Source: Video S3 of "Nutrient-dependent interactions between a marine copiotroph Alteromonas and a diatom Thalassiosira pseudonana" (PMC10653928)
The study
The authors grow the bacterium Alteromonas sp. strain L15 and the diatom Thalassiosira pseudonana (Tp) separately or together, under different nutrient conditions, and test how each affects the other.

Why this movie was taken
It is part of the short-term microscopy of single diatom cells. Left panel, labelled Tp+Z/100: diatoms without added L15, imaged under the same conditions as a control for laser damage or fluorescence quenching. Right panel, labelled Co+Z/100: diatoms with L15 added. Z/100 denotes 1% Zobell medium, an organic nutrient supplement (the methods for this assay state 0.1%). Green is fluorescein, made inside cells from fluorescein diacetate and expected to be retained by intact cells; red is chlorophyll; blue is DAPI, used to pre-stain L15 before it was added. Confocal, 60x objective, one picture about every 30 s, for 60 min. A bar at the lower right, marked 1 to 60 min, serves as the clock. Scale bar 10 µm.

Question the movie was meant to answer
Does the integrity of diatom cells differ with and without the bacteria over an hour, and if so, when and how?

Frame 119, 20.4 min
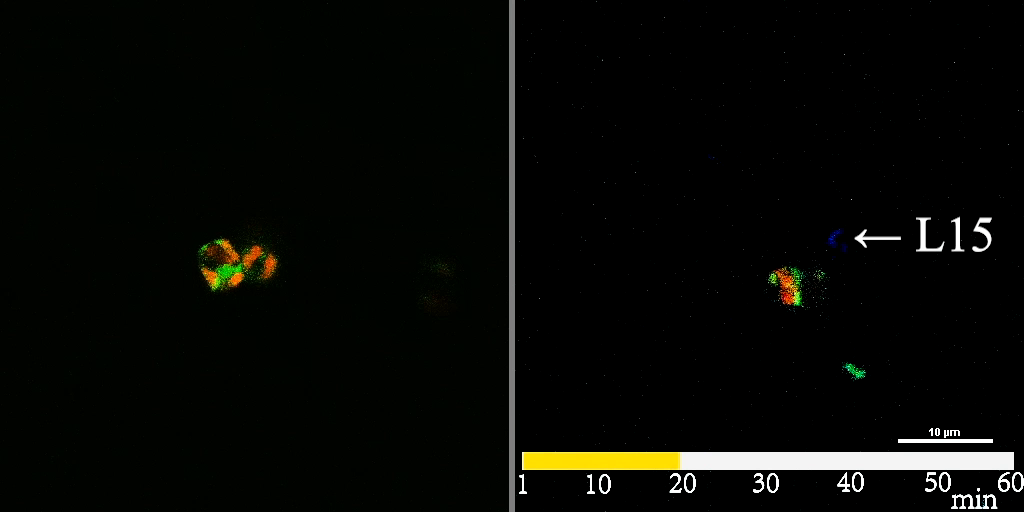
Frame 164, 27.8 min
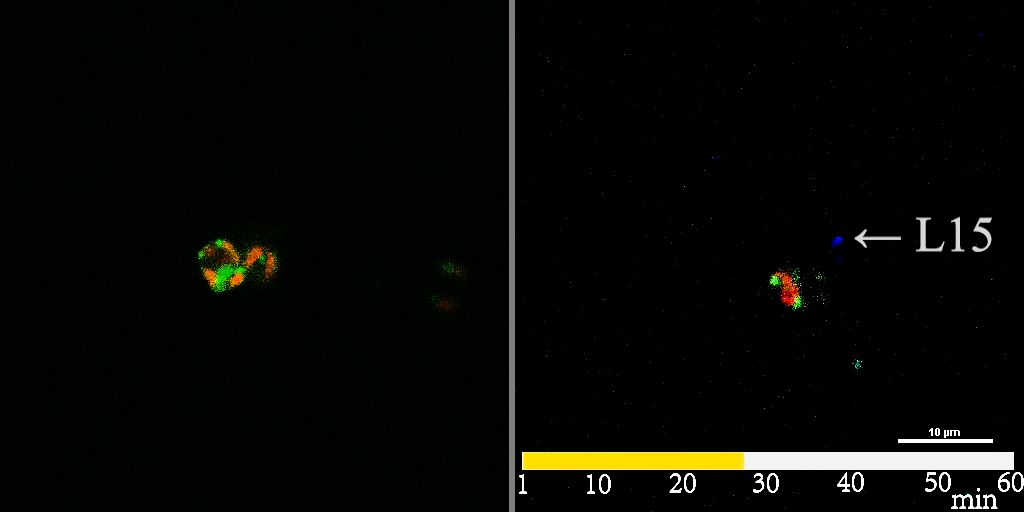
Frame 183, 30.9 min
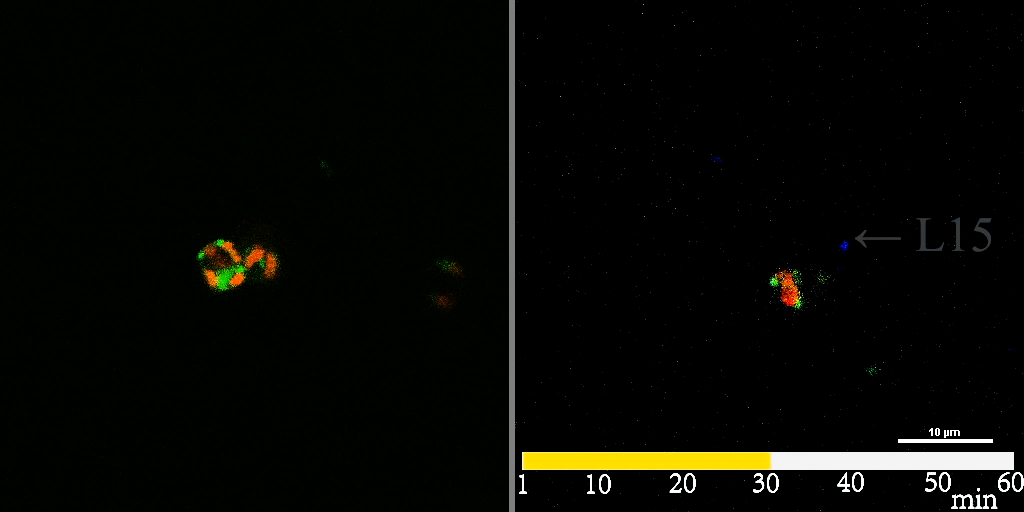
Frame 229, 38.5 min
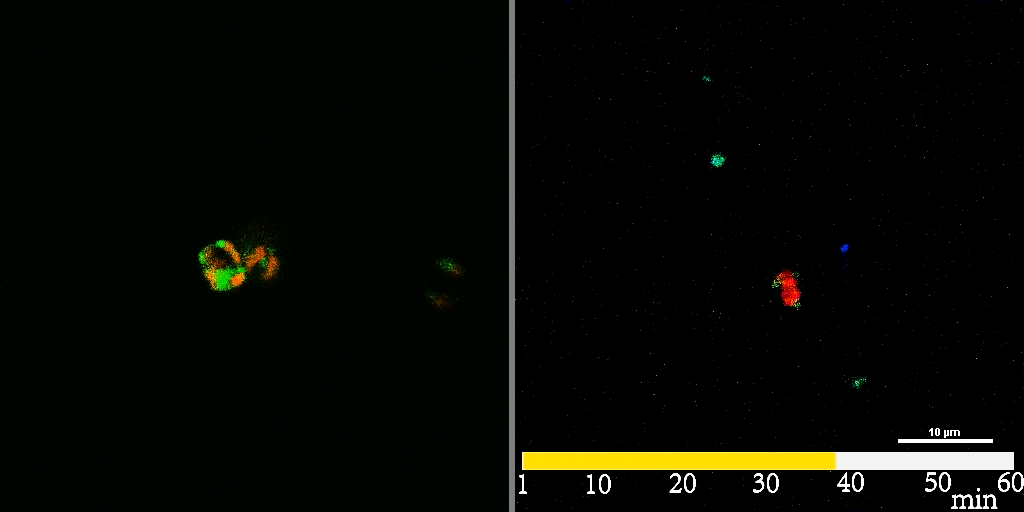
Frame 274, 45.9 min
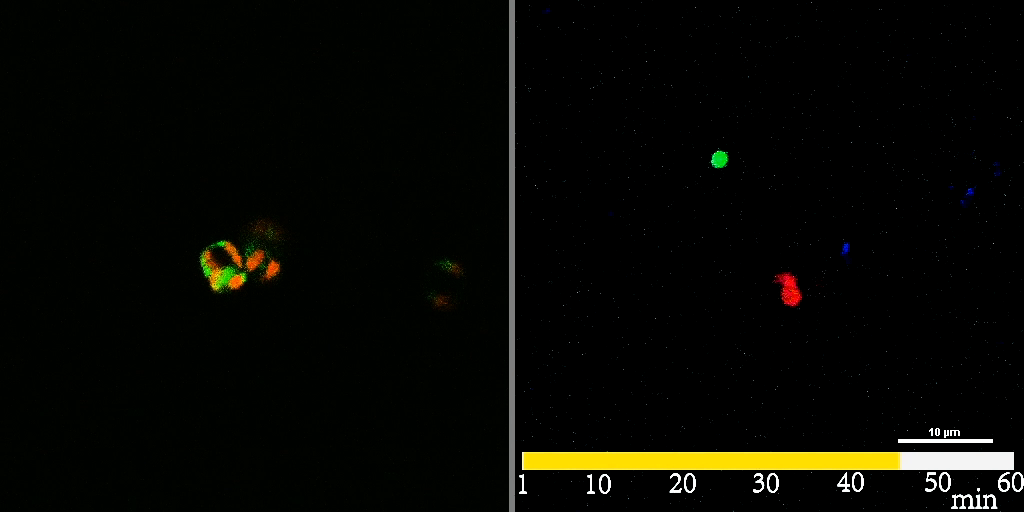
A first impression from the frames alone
Dye is lost compartment by compartment, so one evenly leaking cytoplasm does not explain it. Seen: from about 28 min fluorescein thins over the plastids and along the strip beside them, while rounded pockets about 1 µm wide at the cell ends stay bright, some for about 8-10 min. The far-end pocket goes near 34.5 min, the one by the upper plastid dwindles, and the lower one lasts past 37 min. Established: a small dye crosses a few micrometres of continuous cytoplasm in seconds or less. Inference: the pockets were probably sealed from the leaking part as blebs, vesicles, vacuole lobes or resealed cytoplasm. Alternatives are dye bound to protein, or local pH differences that change fluorescein brightness. The notes describe the pockets but not this diffusion argument, which changes the simple leak reading.

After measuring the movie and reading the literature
Dying diatom loses dye patch by patch
In the one diatom seen losing its live-cell dye in the presence of bacteria, two small spots at the cell's edge stayed bright for about 7 to 10 minutes after the dye beside them had mostly gone, so the loss was uneven, but whether the spots were sealed pockets or only the last thick bits of cell in view is untested.

The decisive tests for sealed pockets are missing: no bleaching test, membrane marker, z-stack or second clearly imaged cell exists. What follows is one diatom.

That diatom was loaded with a dye that only intact cells hold, and lost it in the presence of Alteromonas L15. The paper describes one fade that marks loss of integrity. The first reader noticed that the dye did not leave evenly, which is correct.

Three rounded spots 0.7-1 µm wide stand at the plastid edges from the first minutes, so they are not formed by the leak. Dye beside the plastids thins from about 20 min and is below half at 27.8 min. Two of the three spots last longer: the far-end one until 34.2 min and the lower one until about 38 min. At 31.5-34.4 min the strip holds 0.30 of its starting signal, the lower spot 0.71 and the far spot 1.35; the third spot, at 0.44, flickers and gives little support. Far spot and strip began equally bright, so display contrast cannot create the split. Control dye is steady for an hour, and the red image of the affected cell is stable.

A recheck on six control spots gave evidence both ways. None falls like the strip: they lie between 0.88 and 1.34. But one control spot rises 1.34-fold with no leak, so the far spot's brightening may be movement. The far spot drops 160 units in one interval, against at most 58 in the control, but it partly returns at 37-40 min, and the third spot also drops 94 units and flickers. The drop may be a burst or a small body leaving the optical section.

Open cytoplasm would equalise dye over these distances in under a second (established diffusion, own estimate). If the strip lost concentration, the two lasting spots were not freely joined to it. Separate membrane-bounded parts are the leading reading at about 40%. The main rival, at 30%, is cytoplasm thinning out of the plane without dilution. Binding, pH and stuck particles are less likely; the free particles differ in colour.

The paper's Fig. 4G shows two leftover green dots without comment, and its text and caption disagree on panel times. The nearest known result that I opened is fluorescein changing by compartment in dying rice cells; leaky tobacco cells form vesicle-like structures at the membrane. What is left as new is the measured order and delay in one diatom cell, with its cause untested. The other two movies carry no dye.

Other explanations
1. Cytoplasm thinned or withdrew from the optical section at unchanged concentration, leaving its thickest corners (30%). For: spots pre-exist; UL brightens; the cell's spots move. Against: spots did not grow enough to hold the missing dye (total 0.50), red area unchanged. Needs z-stack, not available.
2. Motion or focus of individual spots (near certain for some of the UR flicker, about 50% for the UL step; about 10% as the whole explanation). For: control spot rises 1.34-fold; UR and UL return after drops. Against as whole explanation: the strip and plastid layer fall steadily while the red image is unchanged; UL's 160-unit drop is 2.8 times the largest control drop (58).
3. Dye bound to protein or structure (8%). For: slow LR decline. Against: UL's one-interval step, unless that is motion.
4. pH differences (5%). For: fluorescein is pH sensitive. Against: seawater entry should brighten leaky parts (established); not tested.
5. Dye-positive bacteria or debris stuck to the cell (5%). For: similar-sized free green particles are present and FDA was not washed out. Against: their red/green is 0.05-0.10 until they fade and blue/green 0.3-0.6; UL 0.41-0.65 and 0.22-0.33; control diatom red/green 0.30. Panels may be displayed differently, so colour is indirect.
6. Clipping, saturation, bleaching, drift, whole-cell defocus (2%): control total green steady, red area and picture-to-picture red correlation steady, equal-baseline argument.

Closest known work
Nearest, opened: PMC4802709 (FDA time-lapse in rice cells killed by blast fungus). Same: fluorescein pattern changes by compartment, with brightening and vacuole shrinkage or rupture, before total loss. Differs: plant; no micrometre spots outlasting the rest by minutes in the passages read.
PMC8117276, opened: heat-killed tobacco cells leak FDA dye within 10 min and form vesicle-like structures inside the plasma membrane; passages read do not report dye kept in them.
PMC10653928 (source), opened: same cell, reported as one fade.
PMC13710752, opened at passages: Alteromonas macleodii makes Thalassiosira rotula protoplasts emerge within 72 h; no FDA pattern found.
PMC13059764, opened at passages: A. macleodii EP and T. pseudonana; still images, no dye loss.
PMC4763246, opened at passages: TEM of T. pseudonana with strain LY03; wall breaches and organelle damage, no dye kinetics.
PMC3117869, search abstract only: Kordia algicida protease and diatom lysis.
Left as new: the measured spot-by-spot order and delay in one T. pseudonana cell. The cause is not new knowledge, since it is untested.

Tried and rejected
First crop missed the cell; used only for the picture-repeat count. Search for the round free green spot missed it, not used. UR timing is unreliable: it flickers and its tracker leaves after it fades. Added on recheck: the same spot tracking on six control spots, which weakened the meaning of UL's 1.35-fold rise. The dim neighbouring body on the right also loses its green (top part 16.4 at 10-20 min, 6.3 at 31.5-34.4, 1.5 at 34.5-37.3 display units), but is too dim and out of focus to show or exclude spots; it is not counted for the claim. Rejected as main causes: bleaching, saturation, contrast curve, drift, whole-cell defocus. Seven literature searches found no diatom report of patchy dye loss; the search covers titles and abstracts only.

